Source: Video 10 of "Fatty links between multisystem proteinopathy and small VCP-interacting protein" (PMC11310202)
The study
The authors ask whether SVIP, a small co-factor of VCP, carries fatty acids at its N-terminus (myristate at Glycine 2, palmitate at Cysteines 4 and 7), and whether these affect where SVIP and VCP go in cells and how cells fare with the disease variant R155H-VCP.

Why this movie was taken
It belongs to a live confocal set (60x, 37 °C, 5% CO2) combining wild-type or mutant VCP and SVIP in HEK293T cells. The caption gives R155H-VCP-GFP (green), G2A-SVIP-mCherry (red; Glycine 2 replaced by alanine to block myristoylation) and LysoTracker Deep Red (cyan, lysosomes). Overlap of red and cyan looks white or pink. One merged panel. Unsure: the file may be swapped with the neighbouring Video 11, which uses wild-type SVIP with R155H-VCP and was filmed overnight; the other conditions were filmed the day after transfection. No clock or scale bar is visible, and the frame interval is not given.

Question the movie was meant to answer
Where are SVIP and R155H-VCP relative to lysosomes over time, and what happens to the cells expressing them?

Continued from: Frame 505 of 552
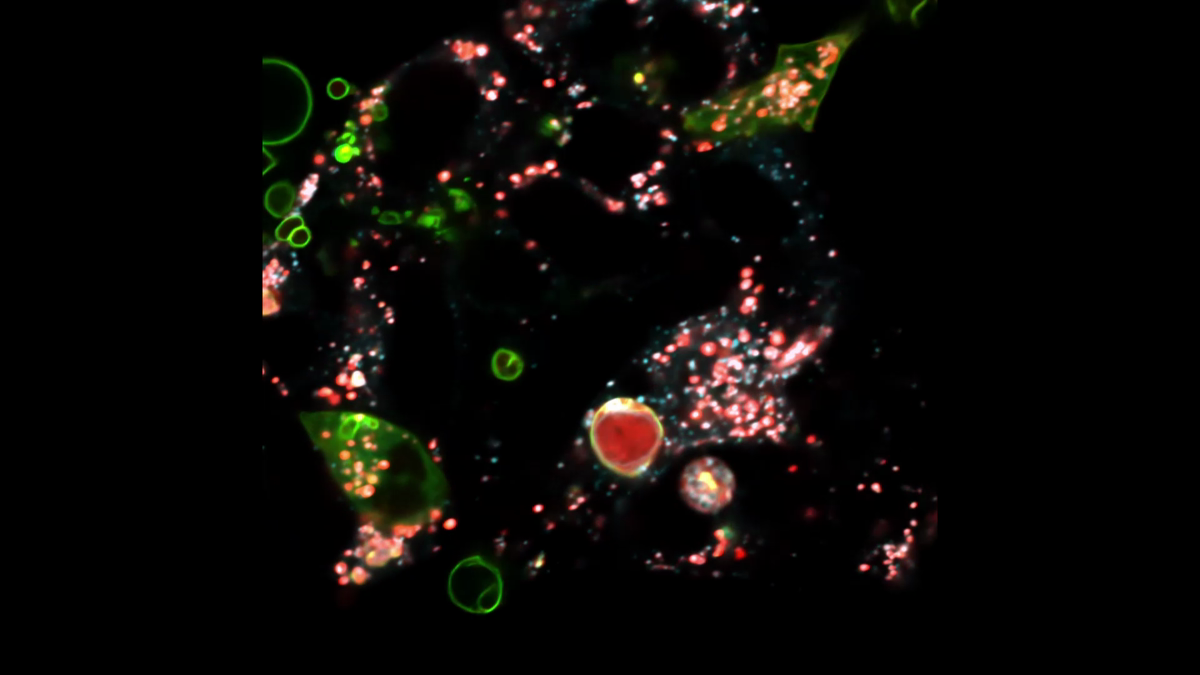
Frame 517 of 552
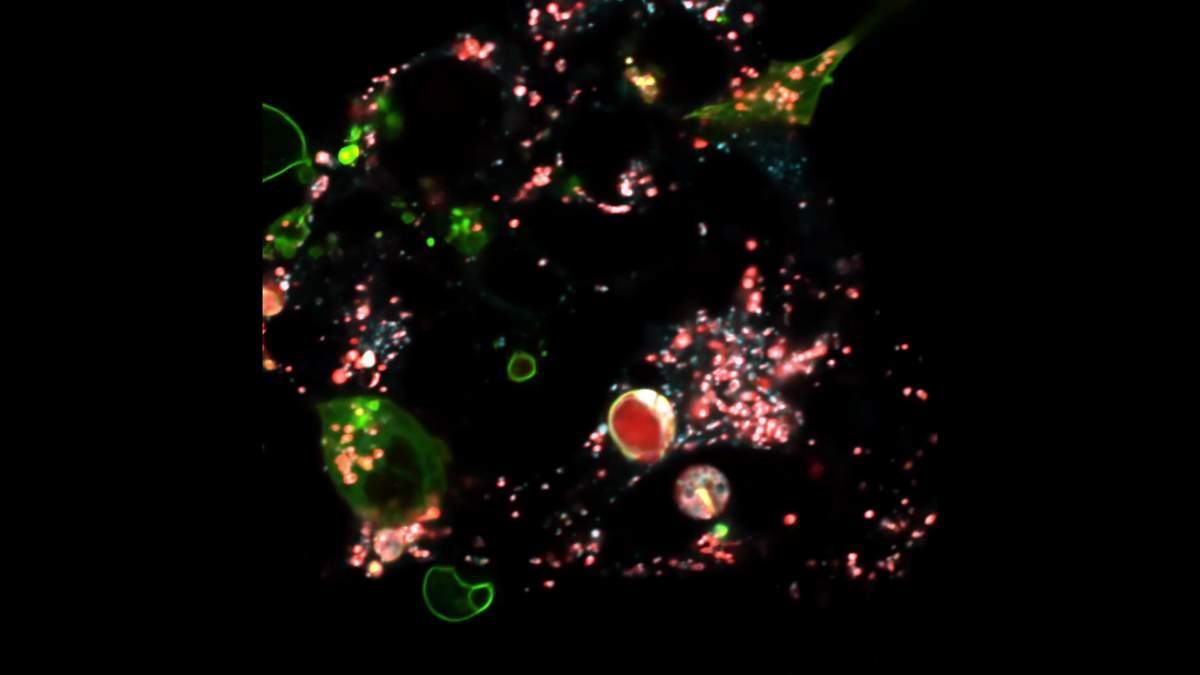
The collapsed interior cell's R155H-VCP debris is being rearranged, and neighbours have probably taken some up. Its flattened sacs give way to a rounder patch of VCP-bright granules with a few SVIP puncta, still with little LysoTracker, so acidification is not evident. Outside the colony, the VCP-rimmed shell dents and keeps a smaller vesicle inside, as a partly deflated membrane sac would.

In the central cell, the oval body's SVIP-filled core narrows and sits off-centre, while a thicker crescent carrying VCP, SVIP and LysoTracker lies on one side. This weakens my reading of a steadily swelling core; rotation of an eccentric core, or a focal shift, would explain both views. The compact sphere's VCP–SVIP deposit persists as a rod, arguing against rapid digestion.

The second VCP cell remains intact, with a clear dark nucleus. Its hollow loops resolve into small VCP-bright spots, so they were not a prelude to immediate collapse. The colony-edge cell narrows but keeps its SVIP–LysoTracker vesicles.

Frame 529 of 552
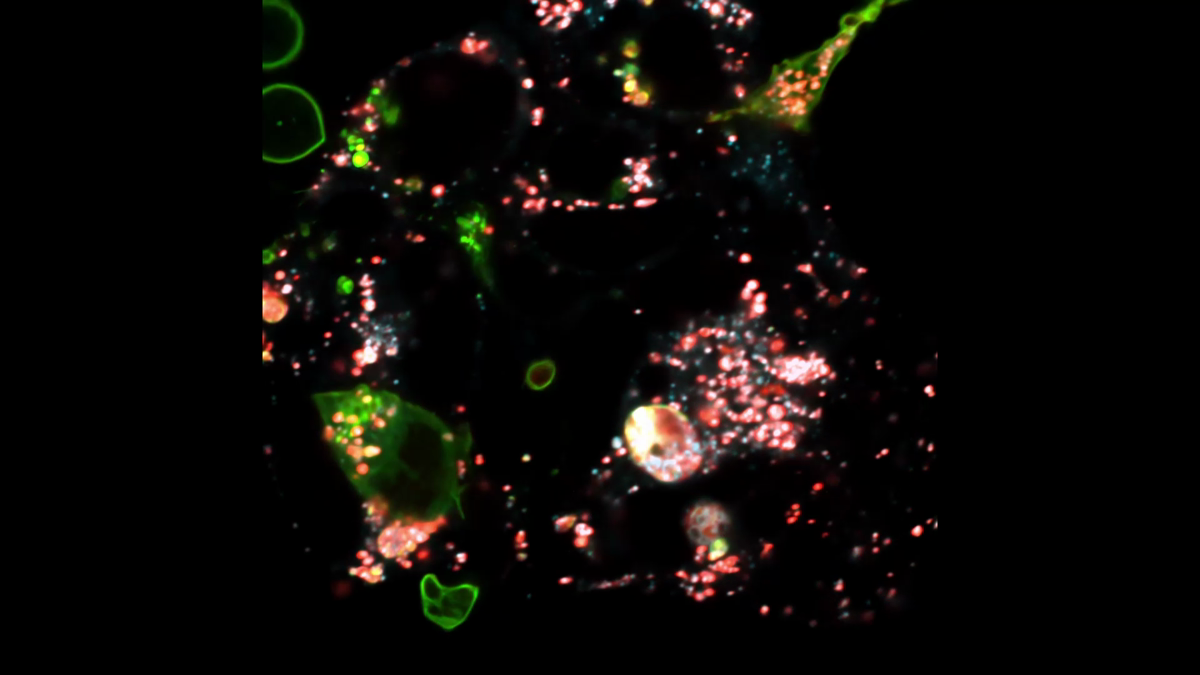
The central cell's oval body now looks like a package of separate contents rather than one swelling vacuole. Its SVIP-filled core shrinks to a patch, the thick VCP–SVIP–LysoTracker crescent lies on the opposite side, and LysoTracker-positive vesicles fill the rest. Rotation or a focal shift could give this view, but the mixed contents favour an engulfed or retained dying cell.

The compact sphere dims and its VCP–SVIP rod gives way to SVIP-rich patches. Acid quenching of GFP fits, though earlier VCP signal returned, so focus may contribute. The small VCP sphere beside it, already LysoTracker-positive, carries more SVIP and LysoTracker and lies against SVIP vesicles, possibly lysosomes docking on debris; its VCP remains bright, so acid has not abolished the GFP.

The collapsed interior cell's debris condenses into branched VCP clumps with a faint tail and almost no LysoTracker, while the shell outside the colony crumples further, as a deflating sac would. The second VCP cell stays intact. The colony-edge cell draws into a stalk with VCP-lined loops, keeping its SVIP vesicles packed in its body; its earlier recoveries argue against calling this death.

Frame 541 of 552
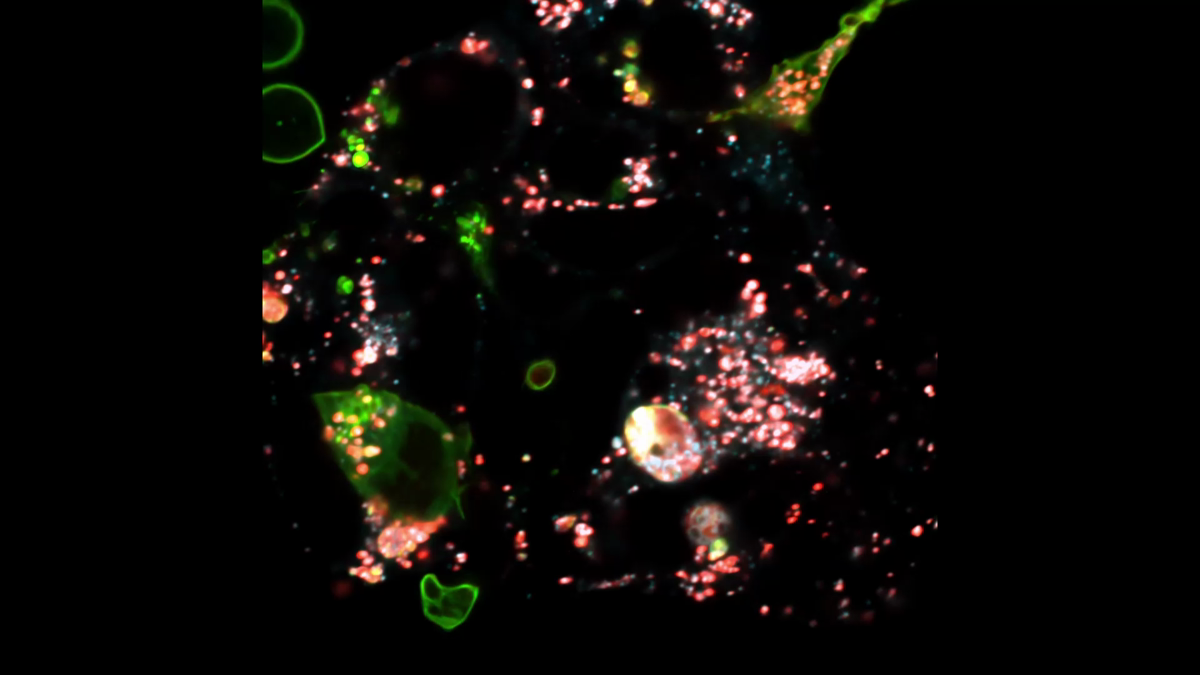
The system shows no new step here. Every SVIP–LysoTracker vesicle keeps its place, even the small ones that moved between earlier time points, because this is the same recorded image held at the movie's end rather than cells that have stopped moving.

The last recorded state is therefore mixed. Two R155H-VCP cells remain whole, with VCP in their cytoplasm and SVIP mostly in vesicles, while VCP-rimmed shells and clumps from collapsed cells persist with little LysoTracker. The oval body, where VCP, SVIP and LysoTracker meet, is probably a dying or engulfed cell, so its overlap is weak evidence that SVIP recruits VCP to healthy lysosomes. SVIP's vesicular pattern matches the study's wild-type SVIP movie and not the diffuse, partly nuclear SVIP of its G2A movie, so a swapped file is the likelier reading; acid-stable mCherry left after degradation may add to the signal. The companion movies follow other cells with unmatched timing, so the deaths cannot be attributed to R155H-VCP or to the SVIP variant.

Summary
VCP is a hexameric ATPase that extracts ubiquitinated proteins. SVIP binds its N-domain, and SVIP's lipidated N-terminus could hold VCP at membranes. Times are frame numbers; the movie holds 45 recorded time points, each for about 12 frames, at an unknown interval. SVIP-mCherry sat mainly in vesicles from frame 1, mostly with LysoTracker, and the vesicles brightened as SVIP accumulated. R155H-VCP-GFP appeared by frames 61–73, filling cytoplasm, largely sparing nuclei and strengthening at cell edges, with dimmer diffuse SVIP alongside in several cells. Three neighbouring expressing cells then rounded, blebbed or ballooned and broke up in turn (about frames 133–181, 217–241 and 277–325). A fourth, interior cell collapsed at 493–505. VCP persisted on hollow shells and clumps. Neighbours probably engulfed some debris, as LysoTracker and SVIP gathered around VCP-rimmed bodies (325–373). The colony-edge cell repeatedly retracted and re-spread, and it and one other VCP cell were whole at the last recorded state. From 481, an oval body in the central cell brought all three signals together.

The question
The movie answers localisation partly. Vesicular SVIP coincides with LysoTracker throughout (frames 1, 241, 373, 529), whereas most R155H-VCP is cytoplasmic or at cell edges (241, 481), where dim SVIP often accompanies it (289, 457, 493). SVIP vesicles inside the VCP-positive cells lack clear VCP rims; in the second cell to die VCP is lower at them than around them (170–217), while in the study's wild-type VCP and SVIP movie VCP is raised there. That contrast could reflect R155H, cell state or imaging. Triple overlap occurs mainly in probable debris or dying bodies (325, 457–529), so recruitment to healthy lysosomes is not shown. Fate is shown descriptively: at least four VCP-expressing cells collapsed, while two persisted. Cause is not answered without matched controls, death markers or a tracked transfection level. The variant is probably wild-type SVIP: G2A-SVIP is diffuse and partly nuclear in Video 9, and the file labelled Video 11 looks the same. Acid-stable mCherry prevents certainty from lysosomal signal alone.

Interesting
1. R155H-VCP stays on thin rims and hollow shells after cells collapse (181, 289, 505). SVIP on them ranges from barely detectable on large shells (181) to about half the VCP signal (289). In HeLa cells SVIP draws VCP to the plasma membrane through its myristate, yet only partly overlaps it (PMC3164199), so SVIP-dependent tethering is plausible here but unproven. I am confident of the rims and unsure of the binding. Test with a membrane dye, soluble GFP, single-label controls, wild-type VCP and SVIP knockout.

2. Neighbours seem to engulf VCP-rich remains and digest them slowly. One sphere gained LysoTracker and SVIP puncta (325–373); a capped VCP sphere lacked LysoTracker at 373–397, and a similar, perhaps identical, one carried it from 457; a compact multicompartment sphere persisted from 433 to the end. Uptake is likely but unproven, since focus varies. Test with z-stacks, separately labelled donor and recipient cells, phosphatidylserine and LAMP1 markers, and uptake inhibitors.

3. The oval body combines an SVIP-filled core, a shared VCP–SVIP rim and LysoTracker-positive contents (481–529). It could be an engulfed dying cell or a giant vacuole. I am confident the signals coincide but not what it is. Test with a DNA dye, LAMP1, correlative electron microscopy, and a pH-insensitive tag on VCP.

